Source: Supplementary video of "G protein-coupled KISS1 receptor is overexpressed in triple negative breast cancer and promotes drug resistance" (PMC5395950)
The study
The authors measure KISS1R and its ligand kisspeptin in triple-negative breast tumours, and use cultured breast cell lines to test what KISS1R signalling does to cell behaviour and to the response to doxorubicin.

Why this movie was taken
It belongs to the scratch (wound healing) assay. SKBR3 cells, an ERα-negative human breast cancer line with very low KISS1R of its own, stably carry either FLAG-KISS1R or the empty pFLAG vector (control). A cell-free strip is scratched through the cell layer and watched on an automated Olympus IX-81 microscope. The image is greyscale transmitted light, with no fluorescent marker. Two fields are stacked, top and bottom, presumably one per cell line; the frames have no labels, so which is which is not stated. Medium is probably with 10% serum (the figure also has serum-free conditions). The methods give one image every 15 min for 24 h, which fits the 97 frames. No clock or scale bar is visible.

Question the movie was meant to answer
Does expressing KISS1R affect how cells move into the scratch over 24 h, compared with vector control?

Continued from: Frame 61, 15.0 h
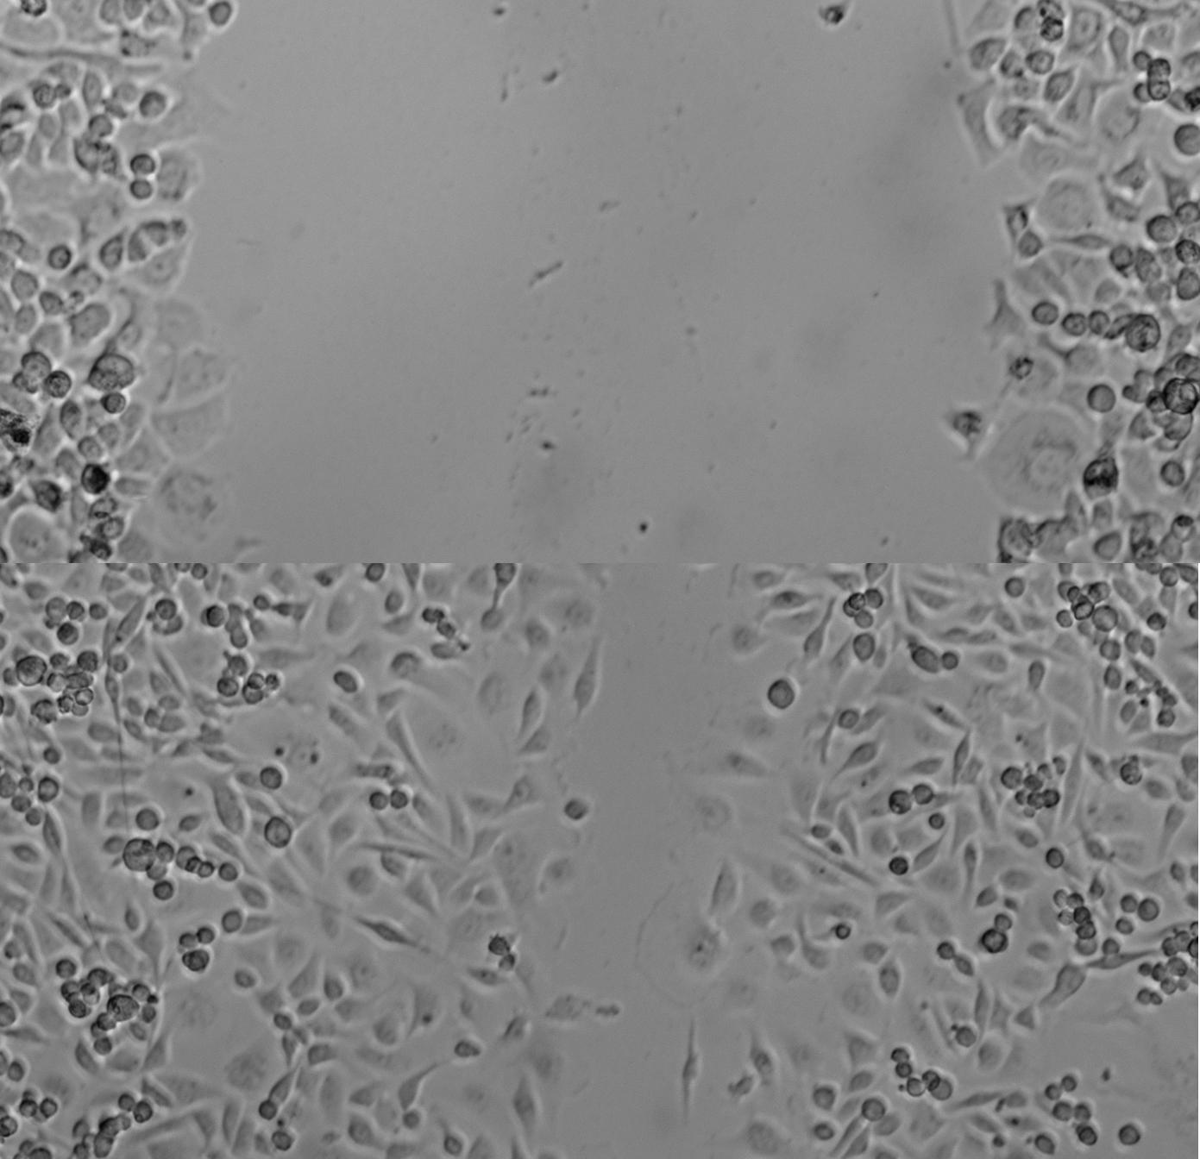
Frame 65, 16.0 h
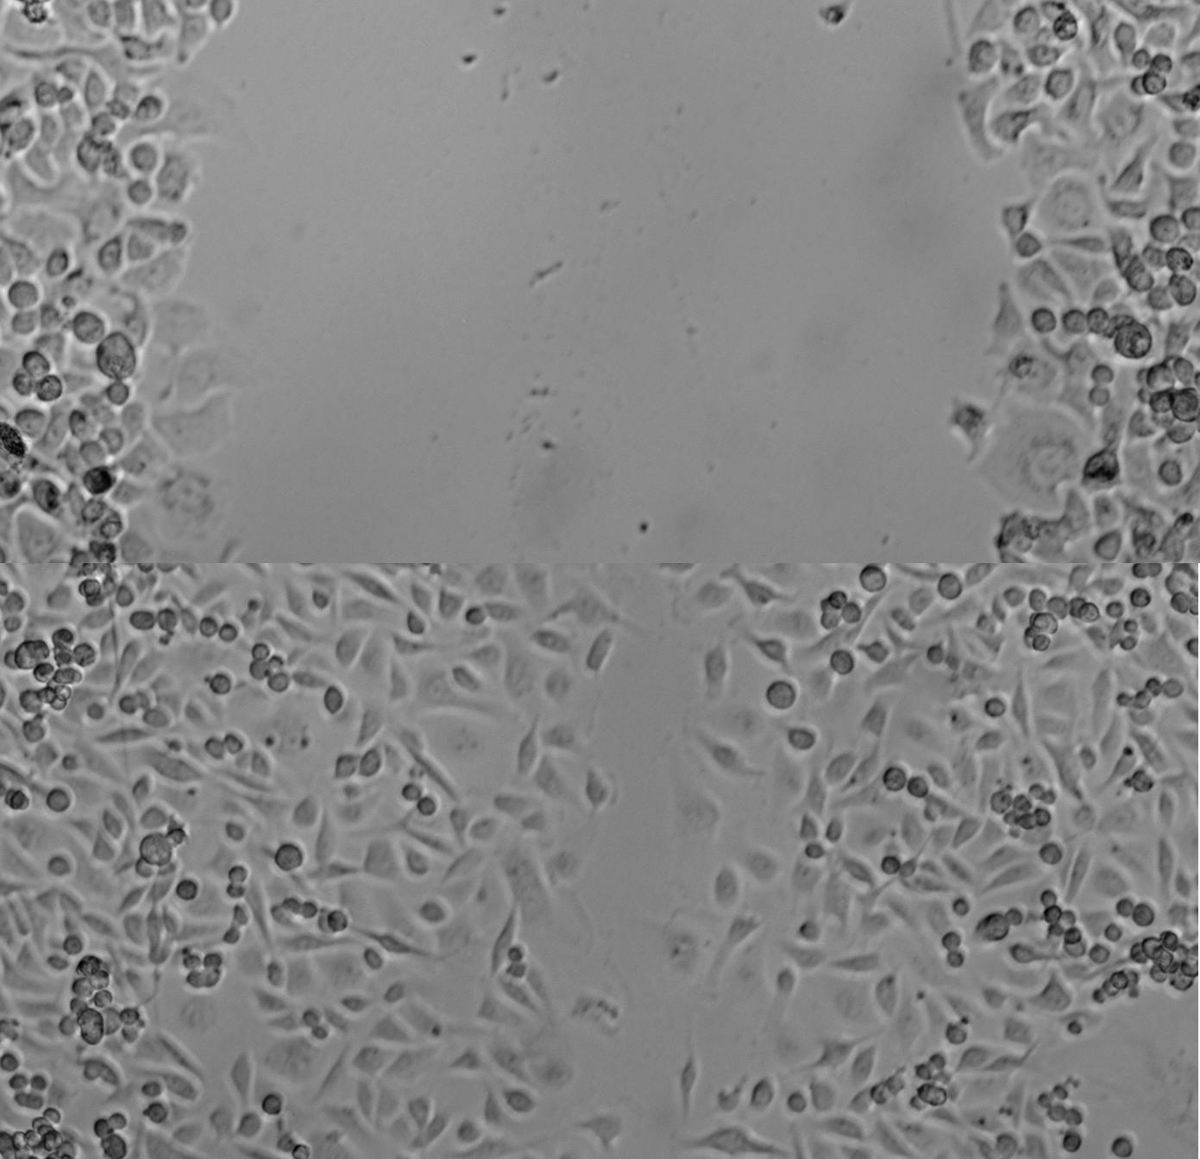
The lower line keeps closing its gap, and a rounded cell at its front returns to crawling, which again shows how reversible the weakly attached state is. On the left margin, a dark, round cell moves a little farther ahead from 15.2 h. By 16.0 h it is a teardrop with a small fan facing the gap, probably a new Rac-driven lamella on fresh integrin contacts. Near the upper end, both margins edge inward, leaving a narrower bare strip. On the right, the giant crescent cell's nucleus again moves forward, while a thin spindle farther down hardly shifts. Another cell below it stretches out toward the gap.

Behind the left front, rounded cells swap neighbours within 15–30 min, clusters loosening into short chains. This suggests weak cell–cell adhesion, though passing crawlers could also be pushing them.

The upper margins hold. The two left-edge bodies, once blebby, have flattened into adjoining polygonal cells by 15.5–16.0 h. They are viable daughters that respread about three hours after splitting, and the edge gains nothing from them.

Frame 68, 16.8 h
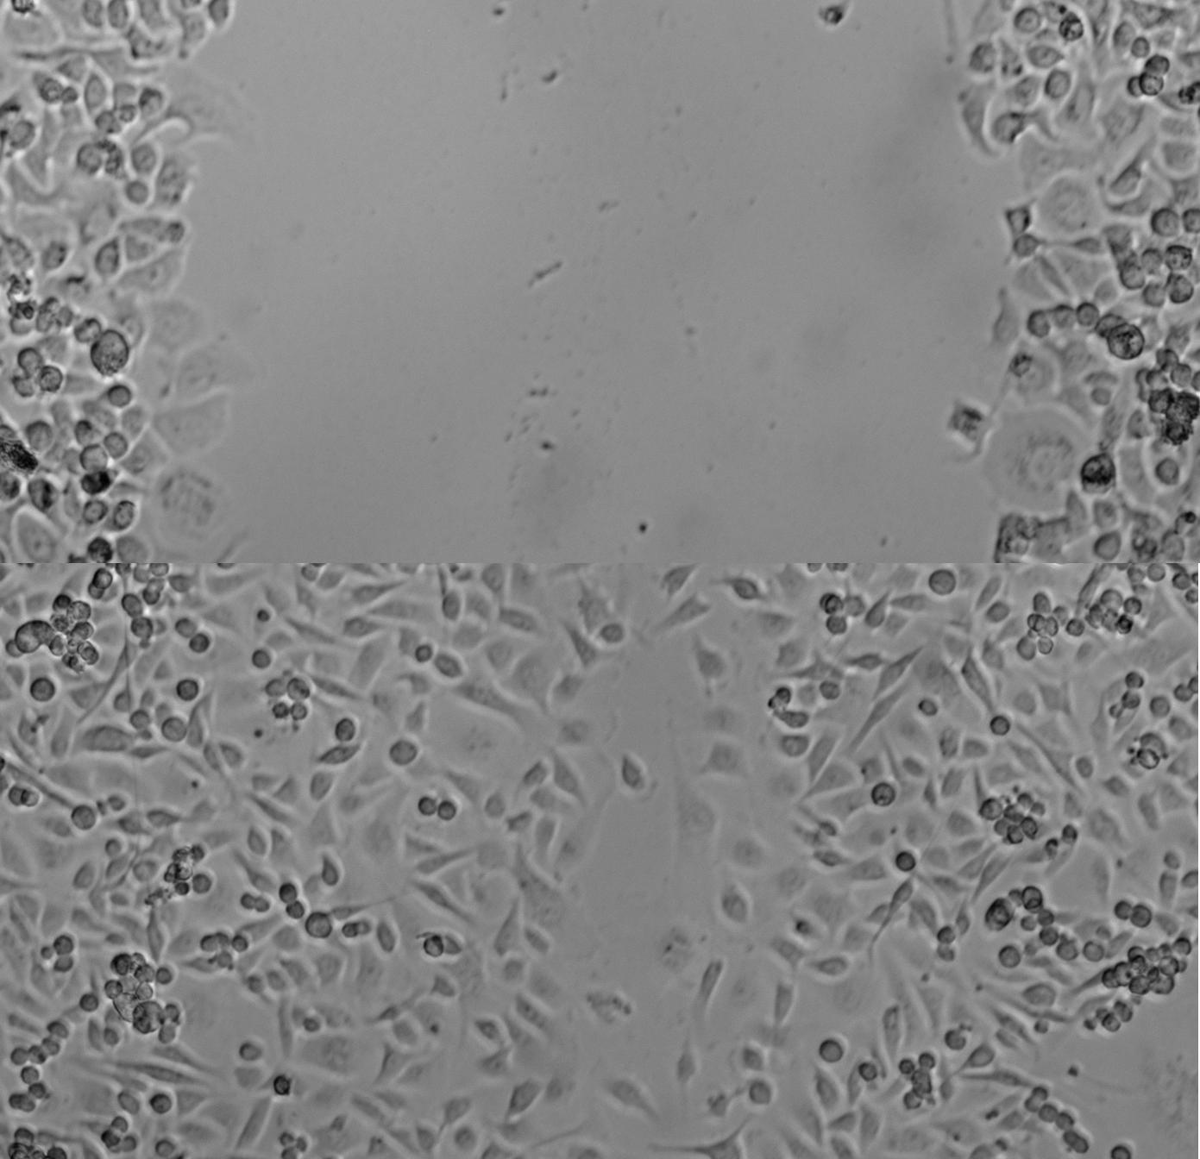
The lower line keeps closing its gap by single-cell crawling, while cells behind the front round up and split. The teardrop cell on the left margin holds almost still until 16.2 h, then pulls its compact body out ahead of its neighbours, so the new fan seen at 16.0 h gripped well enough for myosin to haul the body forward. Near the bottom, another left cell elongates outward as a right-margin cell sends a thin process toward it; the bare strip there is narrow. The giant crescent cell has nearly stalled.

Behind the left front, a large granular cell gives way by 16.2 h to several irregular bodies with small dark fragments; death is possible, but blebbing division cannot be excluded. A big, smooth ball near the right front splits by 16.5 h into irregular bodies that are compacting by 16.8 h, which is probably division. Closure thus proceeds alongside turnover of cells behind it.

In the upper line, an upper-left edge cell spreads a curved lamella. A round cell behind the left margin, crossed by a plate-like band at 16.0 h, splits into blebbing bodies by 16.2 h, a clear mitosis. Both margins essentially hold and the tethered right cell stays put.

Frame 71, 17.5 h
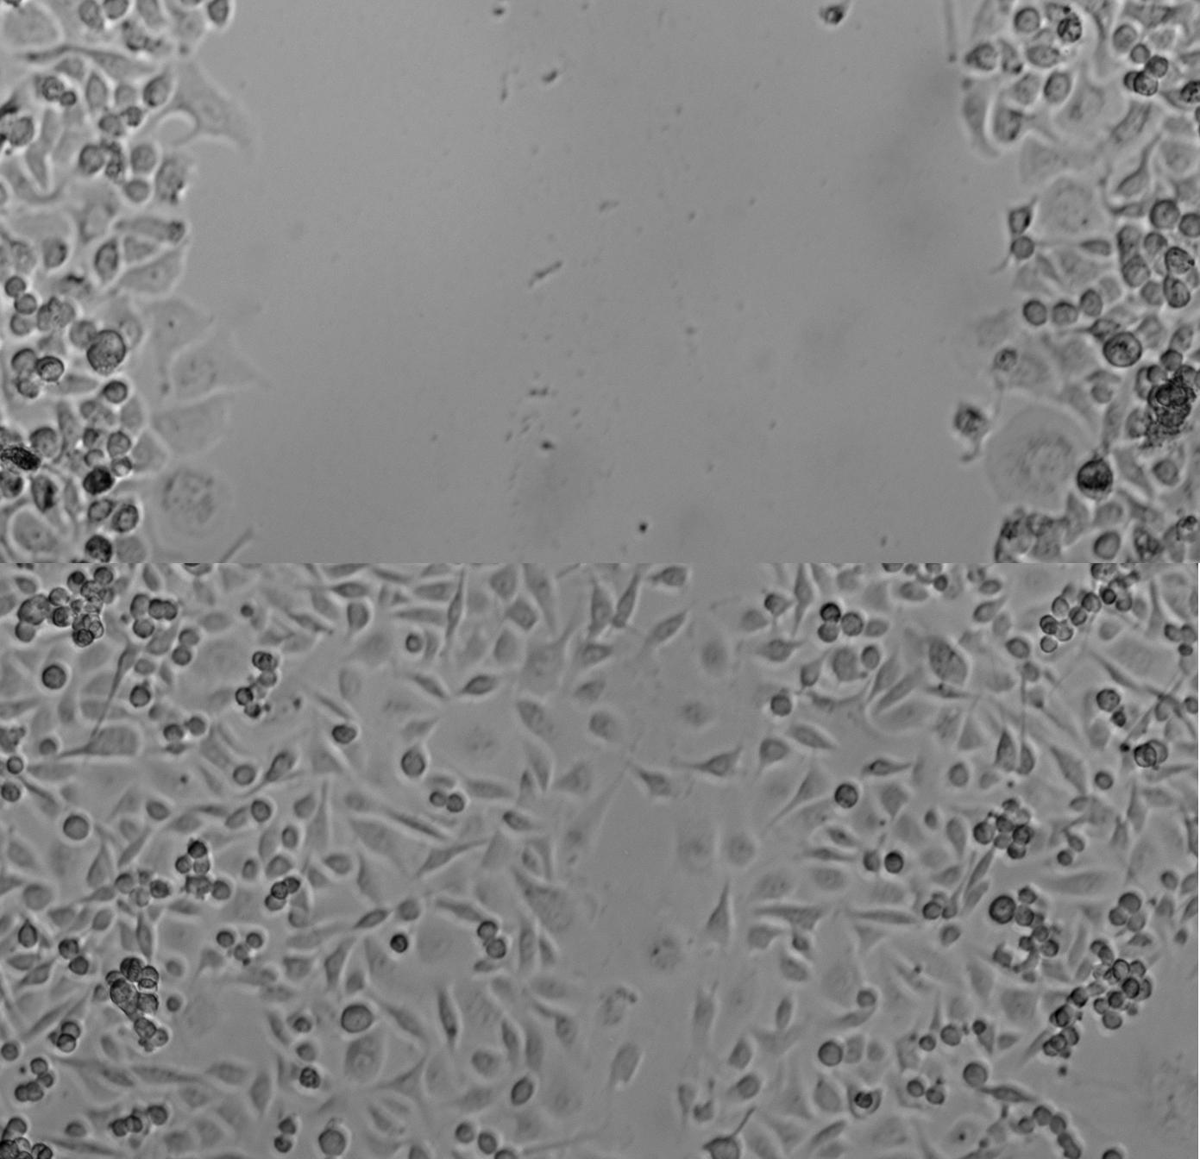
The lower line's two margins begin to meet, one pair of cells at a time. The leading teardrop cell off the left margin gains little body ground, but by 17.5 h it is angular. It points a thin process at a right-margin cell that narrows toward it, while a long, fine tail trails behind. Their tips nearly touch, though junction formation or contact-inhibited locomotion cannot be judged. Farther up, cells on both sides move inward, so bare strip survives mainly as separate pockets. Advance remains uneven: lower on the right, an oval cell probably becomes the tapered one pointing along the margin by 17.2 h, and near the bottom another loses its reach across the gap.

Behind the left front, a large round cell appears to shift several diameters without spreading, consistent with weak attachment or being carried by crawlers. A nearby cluster becomes a short, irregular chain with small fragments, suggesting dispersal plus some death.

In the upper line, the upper-left cell's body fills its curved lamella and forms a pointed front. It can polarise, yet the margins still hold.

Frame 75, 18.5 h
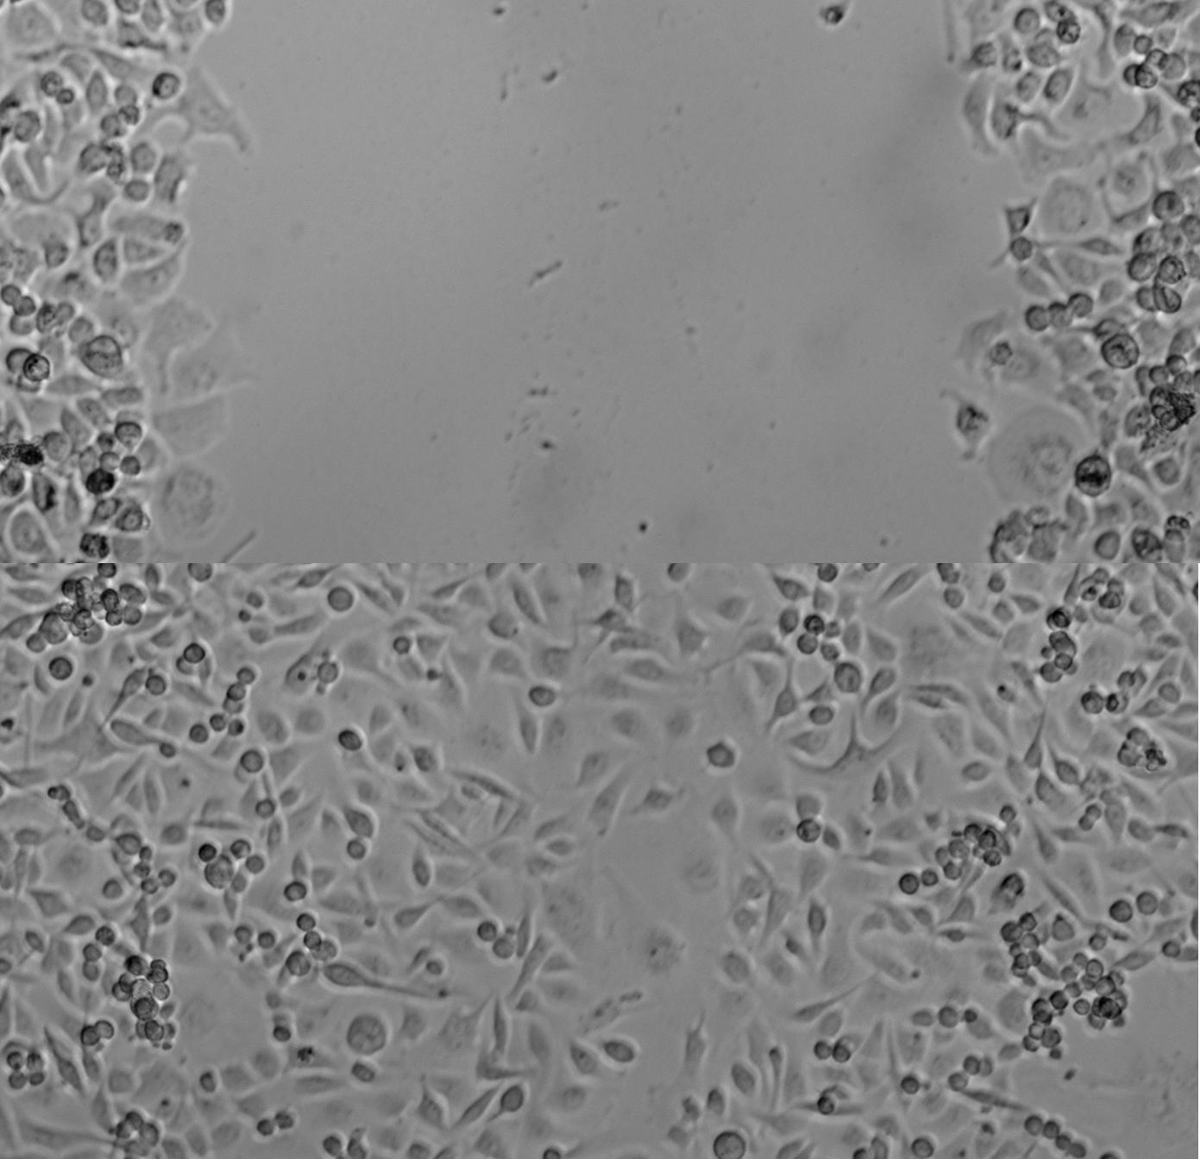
The lower line keeps bringing its margins together, but this first close encounter costs it one leader. The right-margin cell that had reached toward the teardrop cell withdraws its process by 17.8 h, turning spiky, and is compact and rounded by 18.2 h without moving its body. The teardrop holds its own body almost still while pointing its tip at this cell. This fits contact inhibition of locomotion, in which touching cells damp protrusion locally, although mitotic entry or lost grip could also explain it. Farther up, cells now occupy much of the former strip and a right-side cell sends a thin process across; a bare pocket persists lower down.

Behind the left front, the large round cell spreads into a spindle by 18.0 h, then its body shifts away from the gap while a long process stays out toward it. It was therefore viable and able to re-adhere, not just passive cargo. A flat cell beside it rounds up, perhaps entering mitosis.

In the upper line, pointed edge cells gain no ground and both margins hold.

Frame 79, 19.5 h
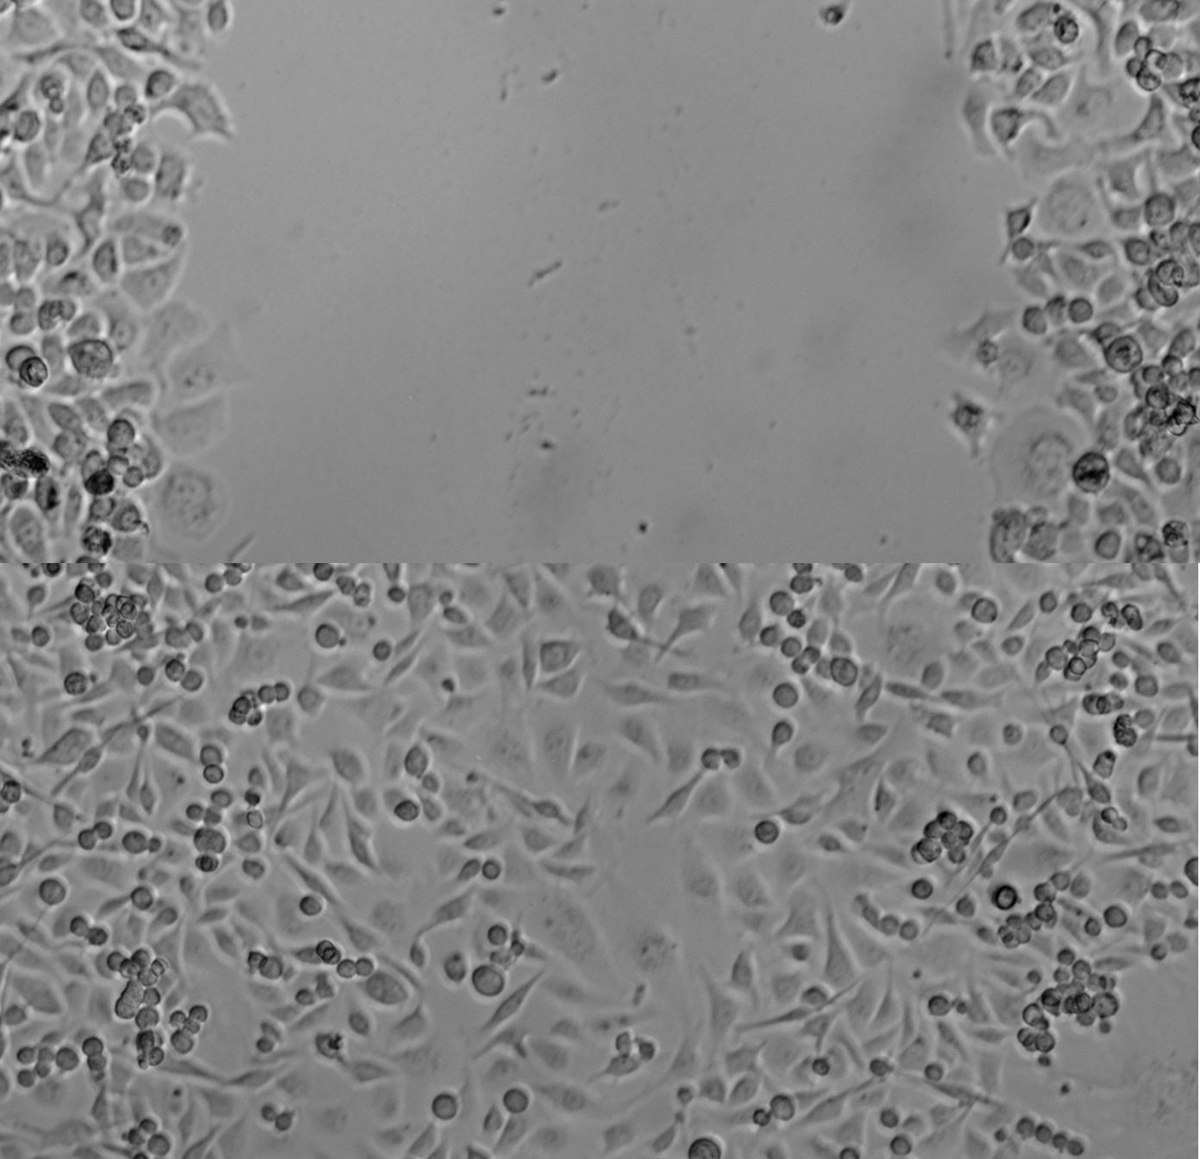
The lower line keeps filling its gap, and the cell that rounded at the meeting point of the two margins now looks to have divided. It stays round through 19.2 h and appears as two small, similar bodies by 19.5 h. That favours mitotic entry over the contact inhibition I suggested at 18.5 h. A spindle cell now lies against the pair, while the bare pocket below persists. Lower down, an oval cell rounds by 18.8 h and becomes a small cluster by 19.5 h, from division or fragmentation.

Behind the left front, the cell with a long process toward the gap loses it between 19.0 and 19.2 h as its body shortens and shifts that way. Myosin tension probably pulled the body toward a gripping tip. Nearby, the large cell that rounded at 18.5 h drifts by little more than its own diameter and stays whole, so it has not yet divided, while another large round cell appears closer to the former gap at 19.2 h.

In the upper line, the pointed upper-left cell shortens its protrusion and slips back; both margins hold.

